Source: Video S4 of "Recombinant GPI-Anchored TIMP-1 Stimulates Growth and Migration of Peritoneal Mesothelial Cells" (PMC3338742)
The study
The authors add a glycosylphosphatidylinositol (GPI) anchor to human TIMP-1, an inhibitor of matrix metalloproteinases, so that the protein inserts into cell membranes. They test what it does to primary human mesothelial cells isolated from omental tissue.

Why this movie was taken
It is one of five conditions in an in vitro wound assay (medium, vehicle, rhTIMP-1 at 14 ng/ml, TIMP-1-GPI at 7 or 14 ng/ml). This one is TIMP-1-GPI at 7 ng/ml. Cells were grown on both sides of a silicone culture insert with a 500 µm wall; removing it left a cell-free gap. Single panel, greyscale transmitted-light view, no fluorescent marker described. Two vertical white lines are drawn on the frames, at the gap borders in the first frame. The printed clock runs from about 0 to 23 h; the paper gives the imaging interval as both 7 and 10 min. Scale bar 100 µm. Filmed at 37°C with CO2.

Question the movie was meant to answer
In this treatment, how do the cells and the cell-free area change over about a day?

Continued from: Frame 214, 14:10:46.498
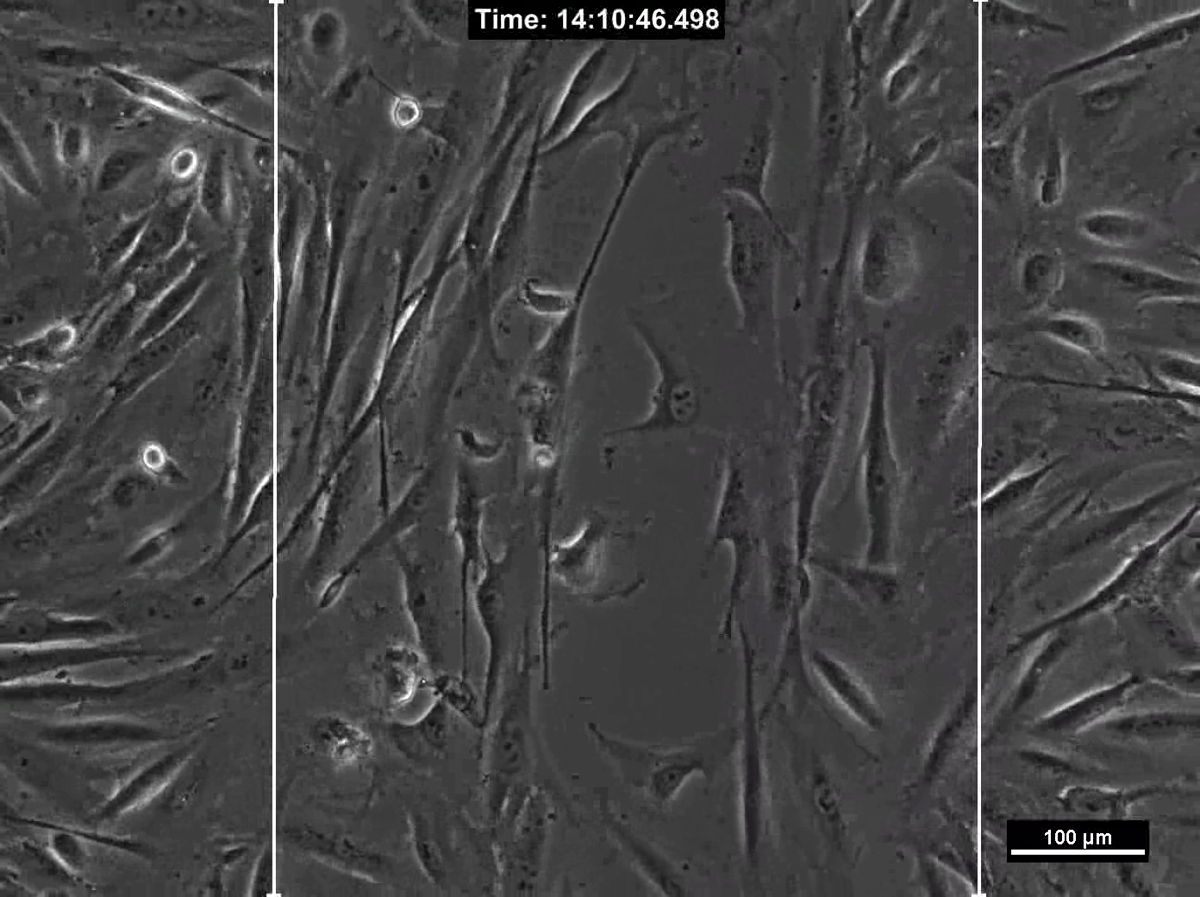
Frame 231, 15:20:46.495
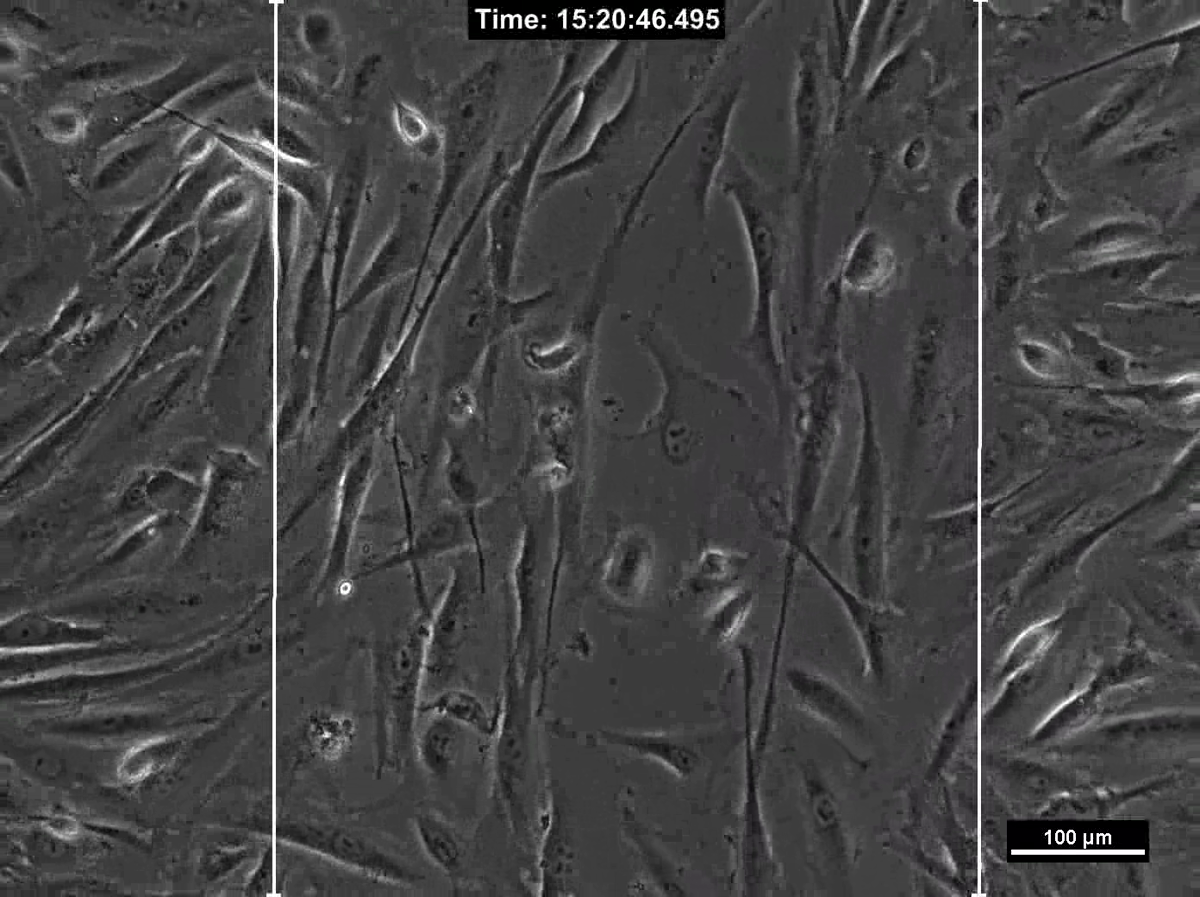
Cells are filling the gap as individuals and cross-bridges rather than as advancing sheets. Another left-hand cell led with a broad lamella, then drew its body about 35 µm inward and now stands compact and clear of its sheet. The lone crescent cell that left earlier has hardly crossed further: it shifted mostly along the gap and redirected a process toward the right edge. With few neighbours to guide it, it may be switching fronts without settling on a direction.

Near the top, the long left process now meets or overlaps a right-edge cell, so a link spans the gap there. Low down, a spread cell narrowed into a spindle lying across the gap. Open stretches up to roughly 120-150 µm remain.

In the lower left sheet, a cell rounded within about 10 minutes, stayed round for about 40, lengthened to an oval at 14:50, was cleaved into two lobes at 15:00, then began flattening. That order, rounding, elongation, then a waist, is what mitosis and cytokinesis look like, so this is probably another division, though separate daughters are not yet clear. Further up, the rounded body left by the 13:30 split flattened by about 14:40, as a second daughter should. Other rounded left-sheet cells reflattened singly, so not all rounding is mitosis.

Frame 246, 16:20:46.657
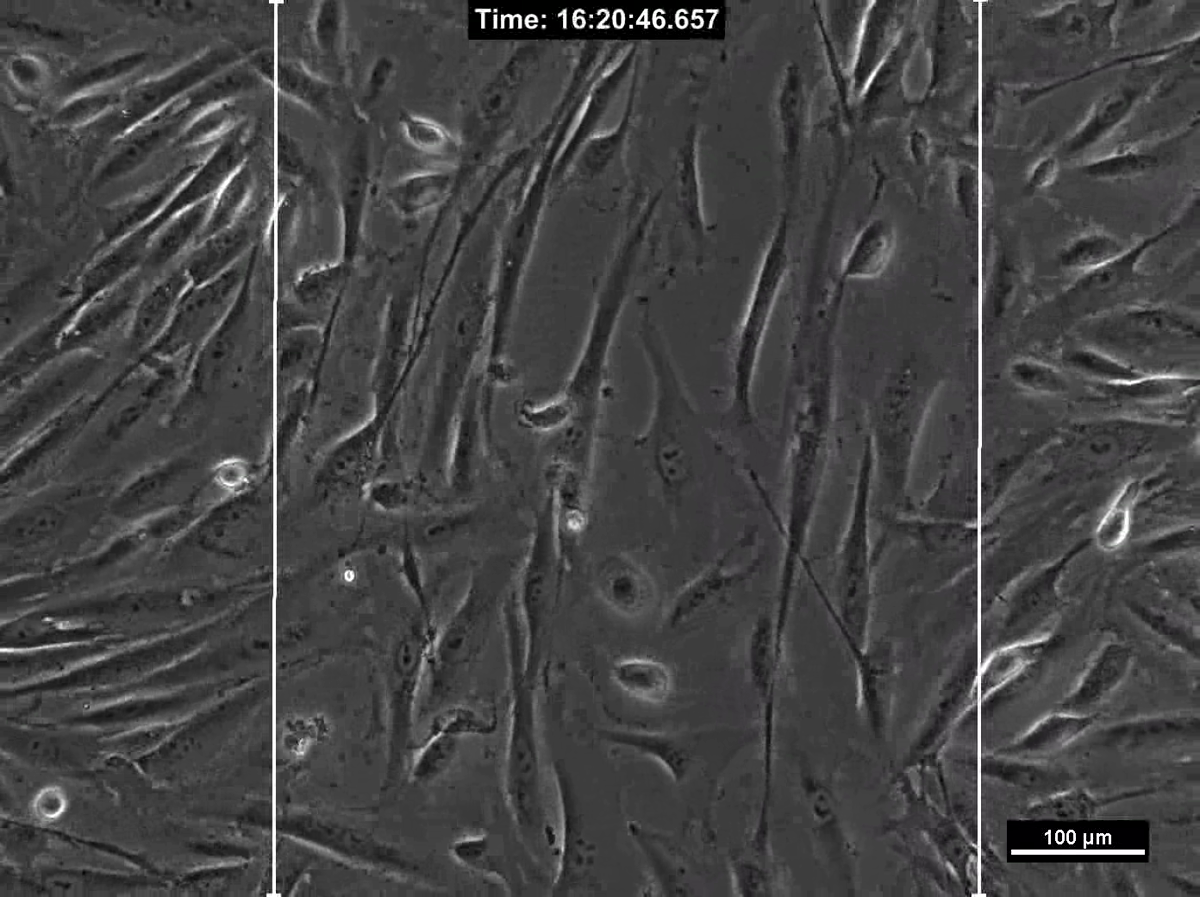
The gap is filling from within, as loose cells settle into the remaining space while neither edge advances as a front. Two small, touching bright cells in the lower middle flattened within 20 minutes and separated; one became a spindle, and the other moved roughly 60 µm toward the left. They are not daughters: at 15:10 they were a spindle and an oval cell about 60 µm apart, and both let go, contracted and met. Sudden loss of grip followed by respreading thus relocates cells across the gap quickly. The compact cell beside them also flattened, exposing its nucleus.

The lone crescent cell spread into a broad triangle, with little body movement, consistent with firmer adhesion. Near the top, the left leader finally thickened along its long process, so its body is catching up. The link there did not last: the partner cell narrowed to a spindle and pulled clear. Open stretches of about 100-115 µm remain.

In the lower left sheet, two adjoining cells now respread where the two-lobed cell was, supporting that division. At the upper left border, a bright strand disappeared as a cell rounded, probably by retraction. That cell slid along the border and reflattened without clear daughters, so rounding alone is poor evidence of mitosis.

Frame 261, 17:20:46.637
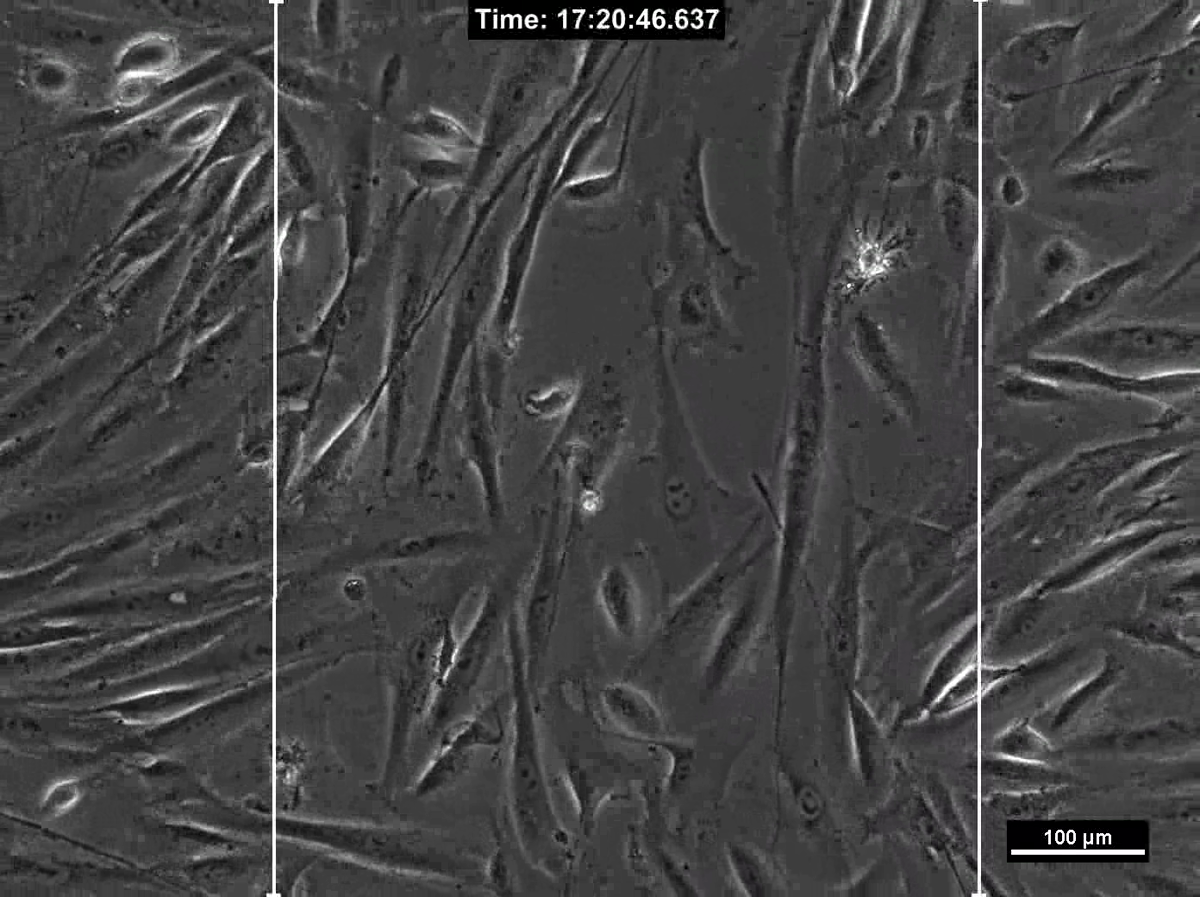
The gap is now changing as much by cells withdrawing as by cells arriving, so it gains little. The upper left leader that was filling its long process pulled that process back more than 100 µm by 17:00 and flattened around its base, reopening a stretch of about 100 µm. Poor grip at its far end is the likely reason. The right-edge spindle across from it probably moved in the other direction, shifting roughly 45 µm toward the middle and spreading until its nucleus showed.

Near the right edge, a compact cell was apparently replaced between 16:40 and 17:00 by a bright body with radiating spikes, ragged and granular by 17:20. This suggests a dying or detaching cell, the spikes being blebs or retraction fibres; mitotic rounding is less likely, given its irregular outline. A single case says nothing about TIMP-1-GPI toxicity. Below it, a broad flat cell contracted into a short spindle, exposing more bare surface.

A newly rounded cell beside a smaller one in the upper left sheet remains ambiguous.

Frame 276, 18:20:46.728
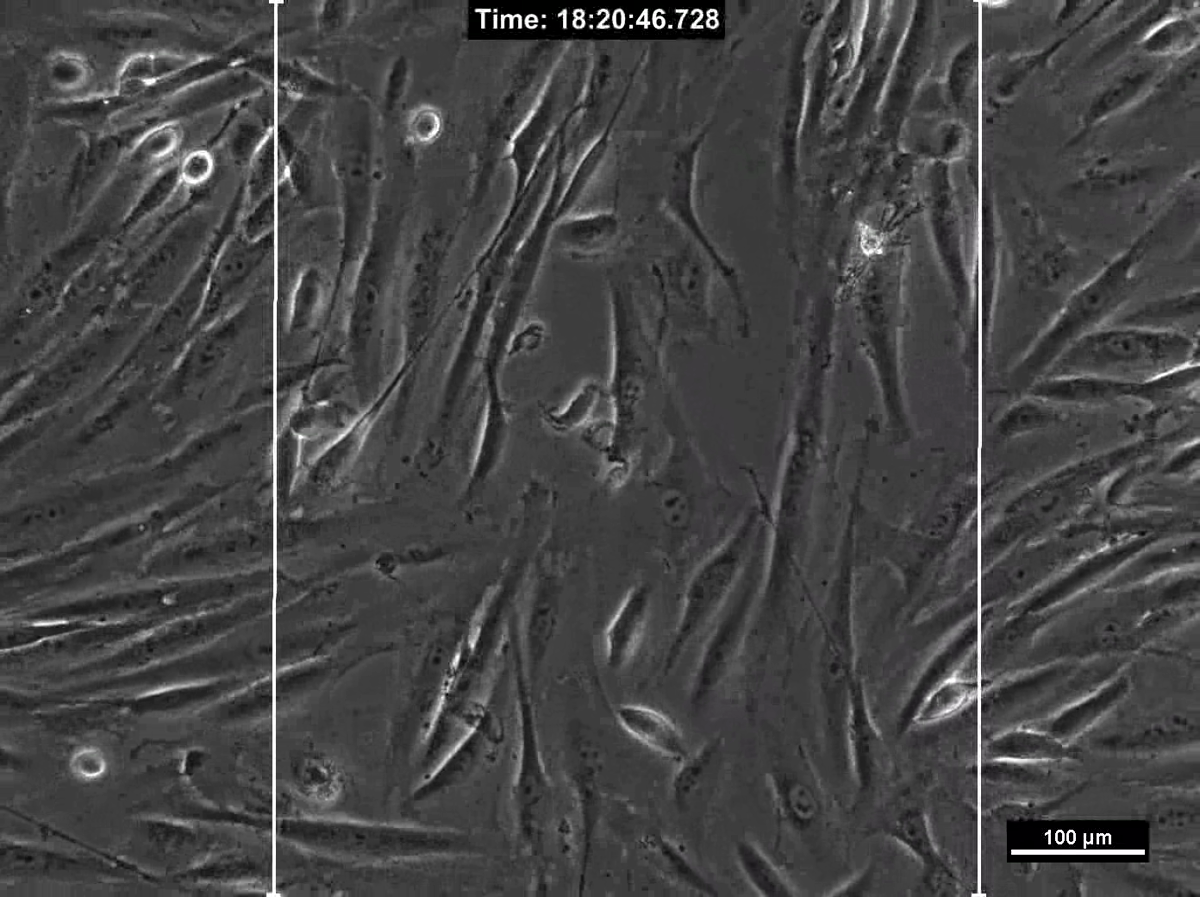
The cells that have left the sheets are still reshaping inside the gap, so they redistribute cover instead of closing it. Between about 17:40 and 18:20, a broad, flat cell in the middle narrowed into a spindle and pushed its front roughly 60 µm up into the open space. It did so along the gap, so it splits the bare patch but uncovers surface beside it. Stretches of about 90-105 µm remain on either side of it.

The spiked body near the right edge has shrunk to granular fragments without respreading, which strengthens the reading of cell death. The spindle below has stretched up toward it, probably using freed surface.

Rounding is now common on the left, and one case is a division. Near the top of the left sheet, the cell that rounded at 17:10 beside a smaller one split at 17:50 into two equal bright bodies, which flattened and lengthened by about 18:20; the smaller neighbour was a separate cell. An upper left cell inside the gap drew in within about 30 minutes and remains a single sphere, so it could be in mitosis or loosely attached. In the sheet nearby, one rounded cell at 18:00 has become a flattening cell beside a bright round one; a division or a neighbour rounding up are equally plausible.

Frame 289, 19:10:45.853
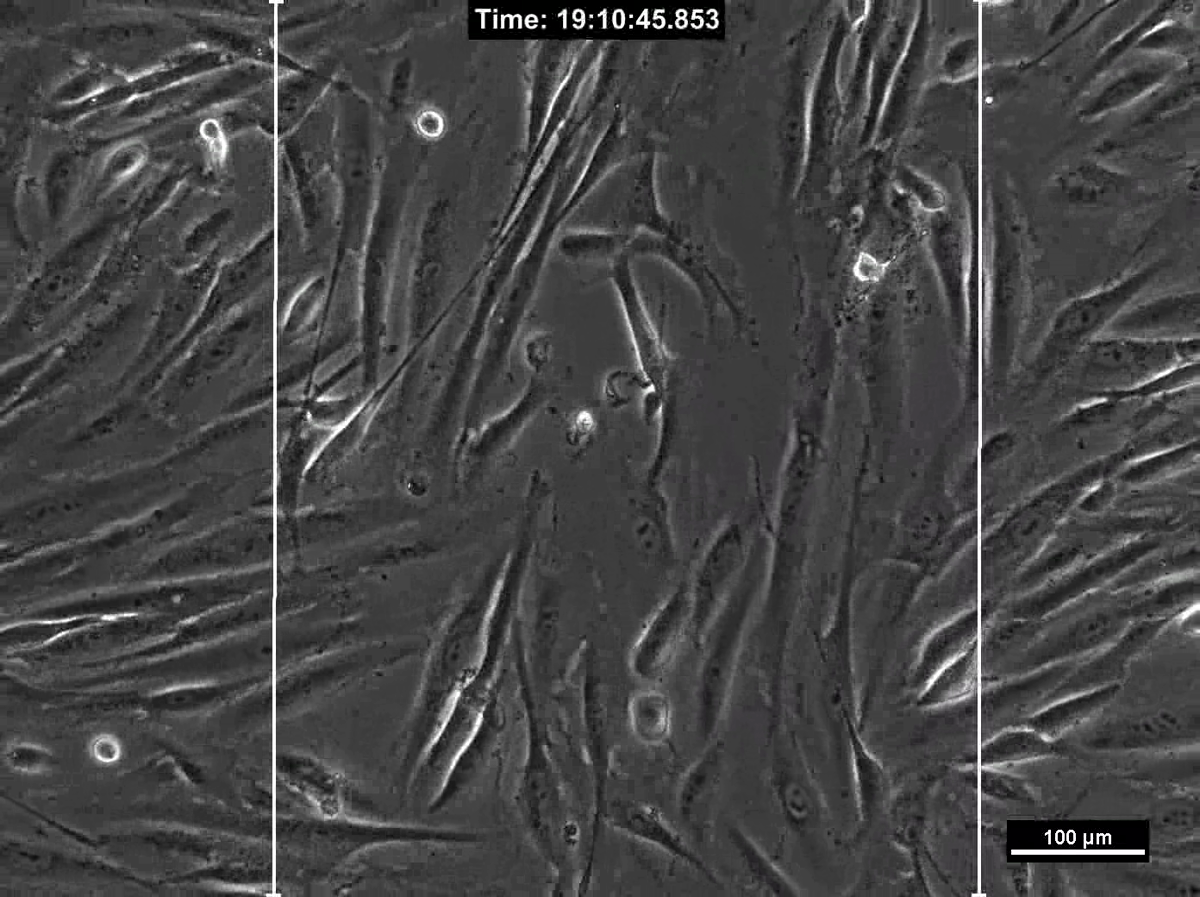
Cells inside the gap are linking into chains without filling it. In the middle, the spindle that had pushed along the gap has narrowed and brightened, consistent with tension, and its tip now meets or overlaps two neighbours. A flat cell below lines up with its rear. This partition persists, but open stretches of roughly 80-100 µm remain on both sides, so net closure is small.

On the left edge, a spindle let go of its long strand by 18:40, shortened, then sent its body and a process toward the middle, so releasing its rear freed it to turn inward.

Lower down, one of the formerly compact cells stretched along a spindle-shaped neighbour, while another beside it drew in almost to a sphere.

In the upper left sheet, the bright round cell became two-lobed by 18:50. Cytokinesis is possible, but the unequal, ragged parts also fit blebbing; either way, its late rounding makes it unlikely to be the sister of the flattening cell beside it. The sphere inside the gap stayed single for the whole interval, so detachment remains as plausible as mitosis.

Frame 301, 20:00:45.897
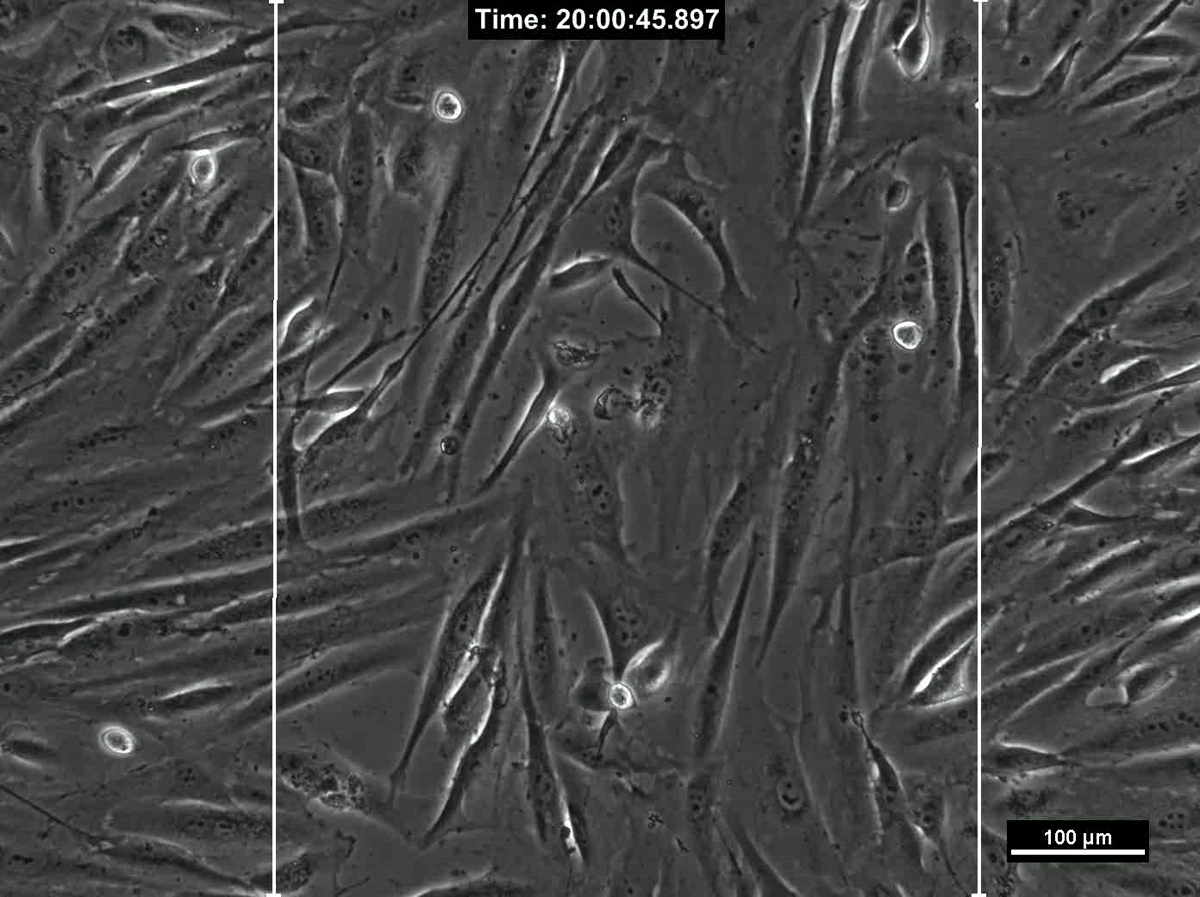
The cells inside the gap are dismantling their chains and spreading, which covers surface more evenly than cable-like contacts did. In the middle, the flat lower cell lost its link to the taut spindle by 19:30, then moved its nucleus roughly 50 µm toward the left sheet. The spindle darkened, its body apparently sliding toward its lower end and leaving a thin tail, consistent with spreading once tension fell. A left-edge process advanced about 55 µm toward the middle, while a longer one low on that side withdrew. Visible bodies remain up to about 80-100 µm apart. Faint streaks there may be thin lamellae, though this frame is also sharper.

In the upper left sheet, the two-lobed cell became essentially one bright body without spreading daughters, so blebbing now fits better than cytokinesis. The sphere inside the gap is still single after more than 1.5 h, favouring loose attachment over normal mitosis. The presumed dead remnant near the right edge rounded and drifted about 55 µm, probably carried by moving neighbours, but its smoother outline makes death less certain.

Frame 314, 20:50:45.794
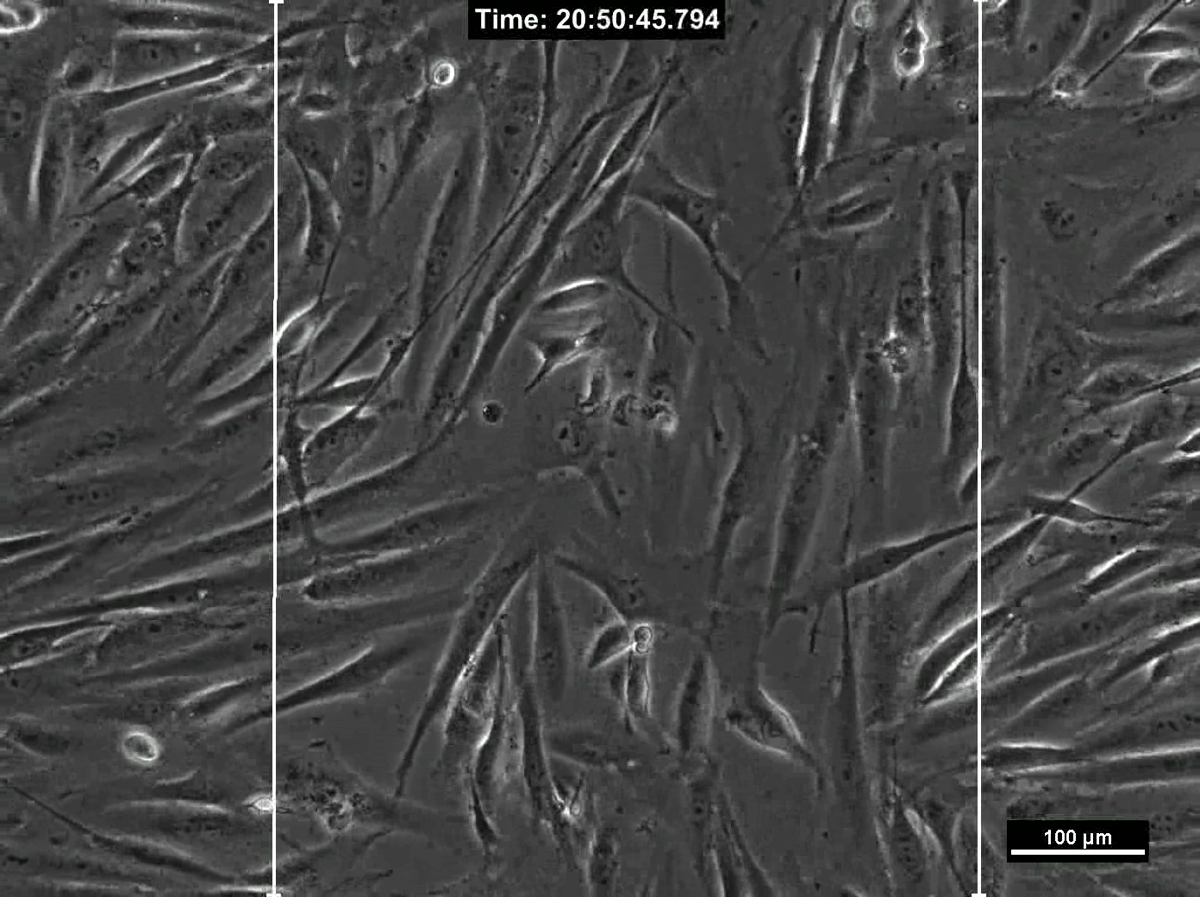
The gap still gains little, because cells entering it are offset by others that contract. One cell from the right edge lengthened its front roughly 40-50 µm inward and narrowed into a spindle lying across the gap. In the middle, a long spindle lost its upper end within 10 minutes, shortening by about 80 µm, while in the lower right a flat cell drew in abruptly to a spindle after 20:40. Recoil that fast suggests weak adhesions failing under myosin tension. Visible bodies remain up to about 85-95 µm apart.

At the upper right, just inside the border, a cell rounded by about 20:20 and by 20:40 was two similar, touching bright bodies. This is probably cytokinesis, though respreading daughters are still needed to confirm it.

The smooth remnant near the right edge broke up into granular blebs, restoring cell death as the likelier reading. The upper left sheet's ragged bright cell flattened without clear daughters, so its blebbing was not lethal.

